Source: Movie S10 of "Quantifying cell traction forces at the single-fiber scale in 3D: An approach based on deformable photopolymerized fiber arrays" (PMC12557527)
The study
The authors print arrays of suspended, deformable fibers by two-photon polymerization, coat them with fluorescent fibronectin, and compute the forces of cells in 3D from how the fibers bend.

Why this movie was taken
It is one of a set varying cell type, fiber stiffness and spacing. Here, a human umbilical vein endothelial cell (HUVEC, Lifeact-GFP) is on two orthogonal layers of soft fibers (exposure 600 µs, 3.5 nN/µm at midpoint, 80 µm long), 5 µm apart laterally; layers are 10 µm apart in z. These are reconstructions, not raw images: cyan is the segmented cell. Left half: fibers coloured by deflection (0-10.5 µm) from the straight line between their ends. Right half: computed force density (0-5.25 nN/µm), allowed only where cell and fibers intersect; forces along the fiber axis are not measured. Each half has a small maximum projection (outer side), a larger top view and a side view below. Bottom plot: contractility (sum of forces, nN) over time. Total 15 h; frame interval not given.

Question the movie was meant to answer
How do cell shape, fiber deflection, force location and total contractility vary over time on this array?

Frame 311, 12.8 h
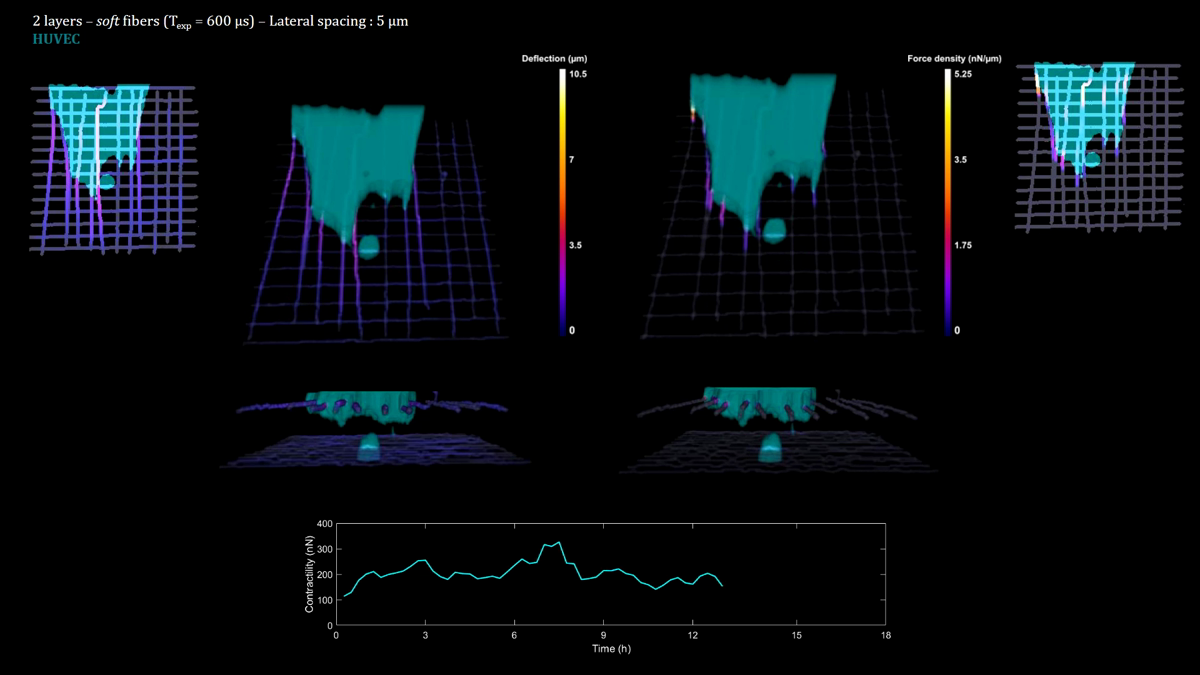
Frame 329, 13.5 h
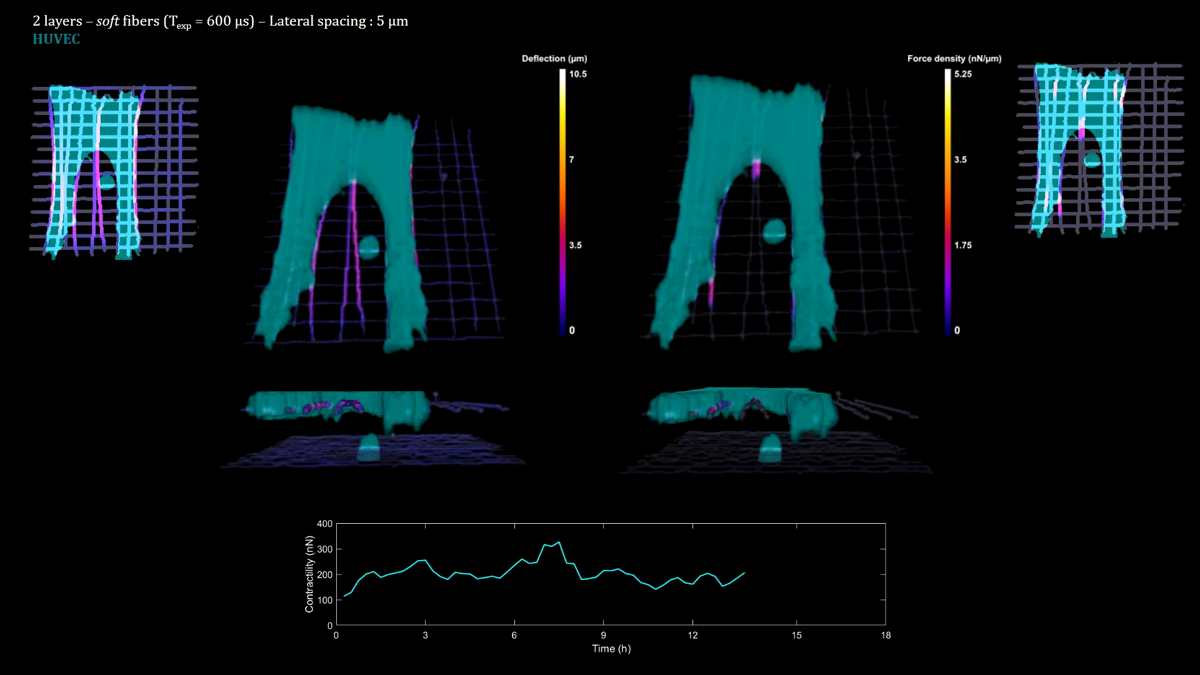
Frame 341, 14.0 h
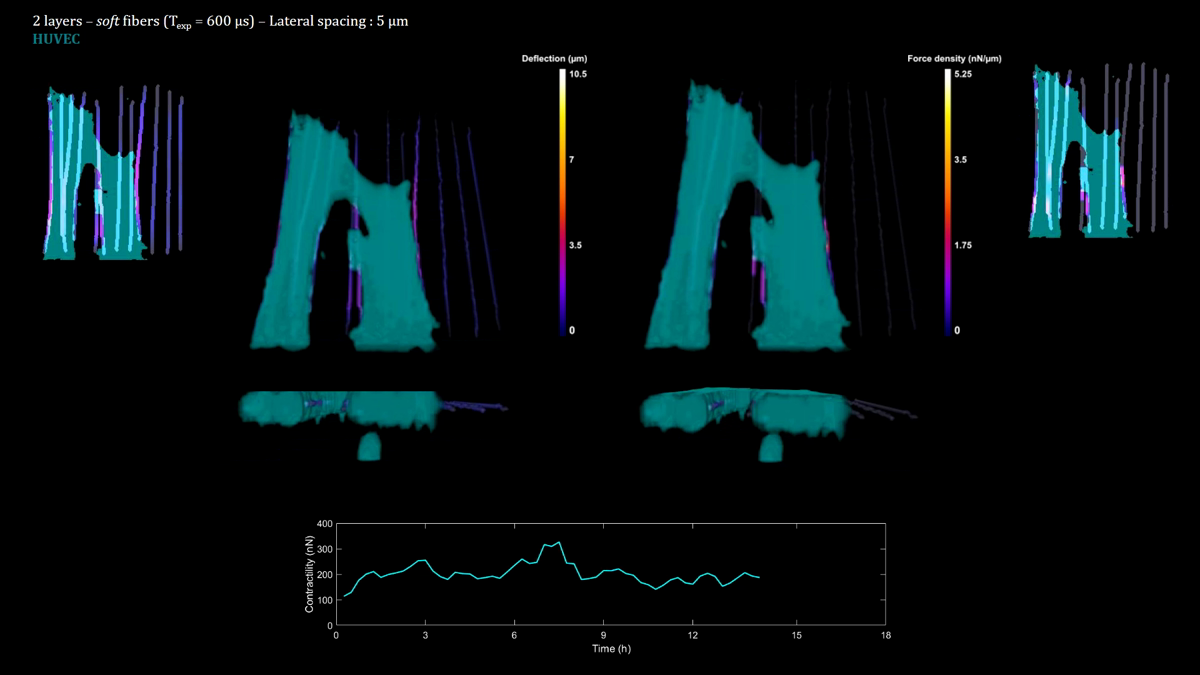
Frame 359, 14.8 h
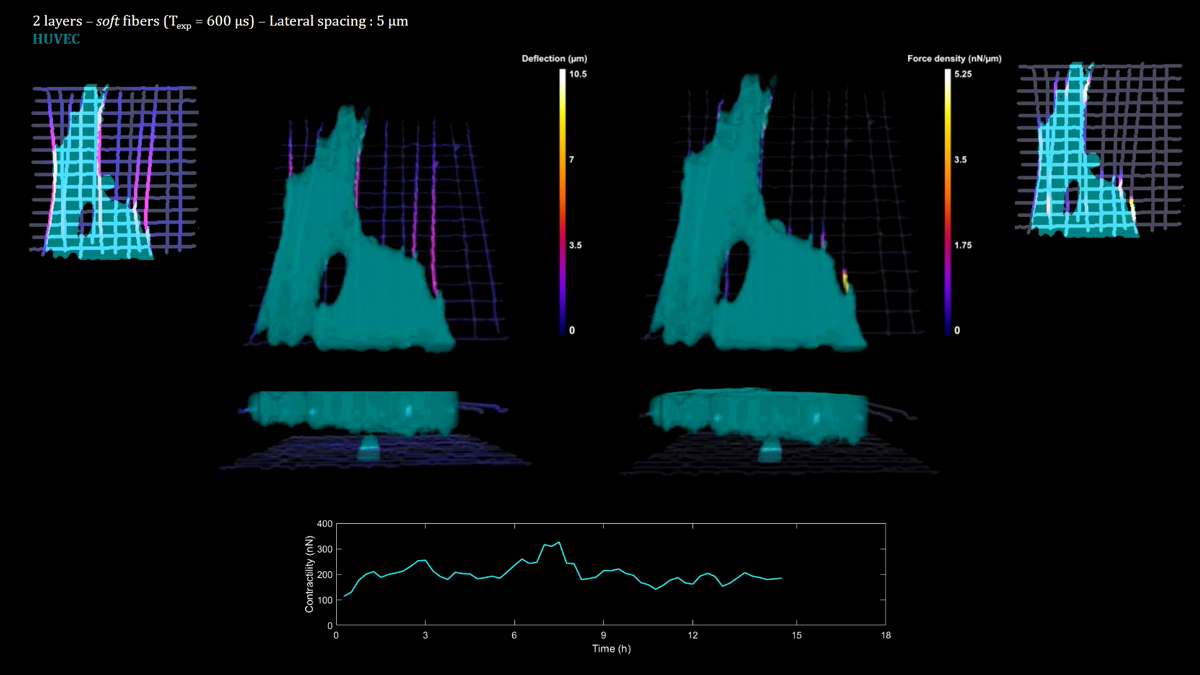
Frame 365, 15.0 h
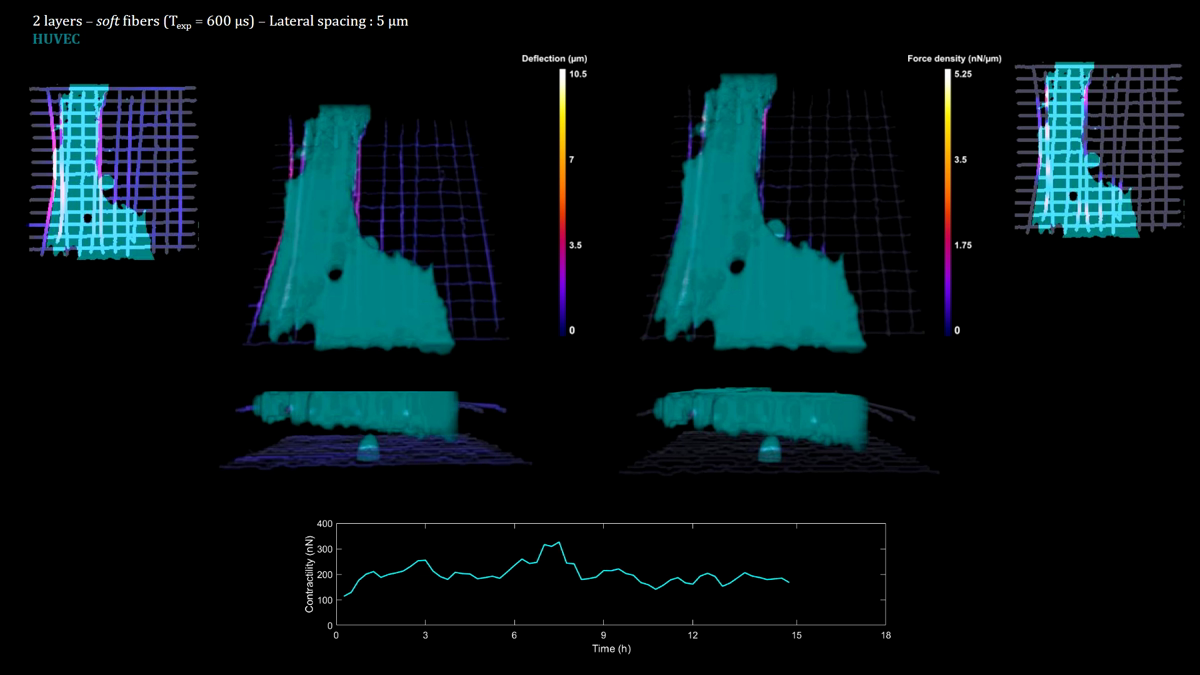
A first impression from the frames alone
A single cell closes on itself into a ring and nearly erases the hole, suggesting fusion of its own membrane. Seen: the two legs of the 13.5 h U are separate at their feet at 14.0 h. A continuous band joins them by 14.5 h, and the enclosed hole shrinks to a small pore by 15.0 h. At 9.8 h a smaller hole in the same cell is also framed by cell on all sides, and it is gone by 10.3 h. Inference: if the feet truly became continuous, one plasma membrane met itself and fused, and upper fibers crossing the hole were left running through closed cell. The earlier notes call this lamella filling in and do not raise the change of topology. Overlapping or merely touching feet merged by segmentation would look the same. Endothelial self-contact matters because self-contact and membrane fusion have been proposed as one route to seamless lumens.

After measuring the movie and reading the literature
One endothelial cell's two arms meet beside a hole
In one filmed blood-vessel cell, one arm spreads sideways until its image meets the other arm and the gap between them shrinks within about half an hour; the actin pictures do not show a securely closed ring throughout, and cannot tell whether membrane fused, touched or overlapped.

What is missing comes first. Membrane fusion was not tested: there is no membrane dye, junction marker or original z-stack, and time steps are 15 min. The test I could run, whether raw fluorescence shows a closed ring, failed at 14:30 and was only marginal at 14:45 and 15:00.

What is seen, in one event in one cell, is this. A HUVEC forms an inverted U on soft fibers. From 14:00 its right leg broadens, and by 14:30 a low lamella with a bright front reaches along the array border to the left leg. The gap between the legs then shrinks as the left leg's tips let go. In the S10 mask the enclosed hole falls to about 5% of its first area in two steps.

S10 alone is weak: the mask is cut where the feet join and counts a bright sphere as cell. Movie S2 appears to be the raw actin image of the same cell. It confirms the join of the feet: the linking signal rises from 3-5 to 21-36 in all three later time points. It does not fully confirm the ring. At 14:15-14:30 the upper link, beside the sphere, sinks to 8-10, within background; later it is 19-20, just above. At thresholds of 20 or more the gap is open throughout. At 15:15 the old hole has partly filled, yet a dim 12 µm² gap remains nearby, like other thin patches of the cell. The earlier case near 9.8 h is unconfirmed.

So the behavior is real lamellar spreading to self-contact, but "closes into a ring" is stronger in the reconstruction than in the raw movie. The cause and nature of the contact are untested. A near-background notch and a separate left tip speak against full continuity; the lack of an obvious seam at 15:00-15:15 leaves fusion possible. I put fusion at 25%.

No clear second case was found in three other HUVEC movies. The source passages and Figs 1, 3 and 4 do not describe the event. The nearest paper opened shows endothelial self-fusion in zebrafish with a junction marker, and cites the same in MDCK cells. Only the culture setting is new here. The original z-stacks of S2 would be the cheapest next test.

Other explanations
1. Overlap, lamella sliding past a retracting leg. For: the left strand keeps a pointed tip while it detaches. Against: no clearly additive bright band. The depth color is too coarse to decide. About 40%.

2. Edge-to-edge adhesion. For: endothelial cells carry VE-cadherin (established knowledge). Against: no linear actin seam, though Lifeact need not mark one. About 30%.

3. Not a ring but a changed connection: the upper link thins to background at 14:15-14:30 while the lower one forms. For: barrier 8-10 beside the sphere. Against: the level recovers to 19-20 later, and a thin sheet or the sphere may hide a link; the 14:15 frame also has a depth-color jump. About 35% for 14:15-14:30; it can coexist with 1, 2 or fusion.

4. Purely a segmentation or cropping product. Against: S2 shows the foot join and the shrinking gap. About 5% for the join; much likelier for S10's closed outline at 14:30.

5. Two cells. For: no nuclear marker. Against: continuous U earlier. About 5%.

6. A ring closed out of view before 14.5 h. Against: feet apart up to the wall at 14:15. About 3%.

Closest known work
Nearest opened: PMC4401649 (Lenard et al. 2015). Zebrafish endothelial cells wrap round a lumen, touch themselves and self-fuse zipper-like into a seamless tube, shown with a junction marker. Same: endothelial self-contact. Different: in vivo, around a lumen, with junction evidence. Left as new here: only the setting, a cultured HUVEC on suspended fibers, in 1 cell and without evidence of fusion.

PMC3839738 (Sumida & Yamada 2013; not available to open; known through PMC4401649): MDCK cells around micropillars eliminate self-contacts by membrane fusion. Same: one cultured cell contacting itself around a gap. Different: epithelial, pillar in the hole, fusion reported.

PMC5490010 and PMC10959525 (not opened; search results): tunnels through single endothelial cells, triggered by toxins; different origin.

PMC10497540 (not opened): protrusions coiling around fibers; related setting only.

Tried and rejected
Foot join as mask or crop artefact: rejected with S2. Join present before 14.5 h: rejected (level 3-5).

My first reading, that raw S2 shows a closed ring from 14:30 and the hole gone at 15:15: withdrawn after a check. A test of escape restricted to below the hole had no valid negative, since it read 25-59 before contact because the feet reach the wall; it is not used. The top-link test with the sphere masked gave 2-5 at 14:15-14:30, but the mask may cut the link, so I rely on the unmasked 8-10 instead.

Z-offset from S2's color code: none seen, too coarse. Additive overlap band or lasting seam: not decisive. "Upper fibers left running through closed cell": not supported; the gap lies between two neighboring fibers and is crossed by the other layer only, and wrapping was not resolved.

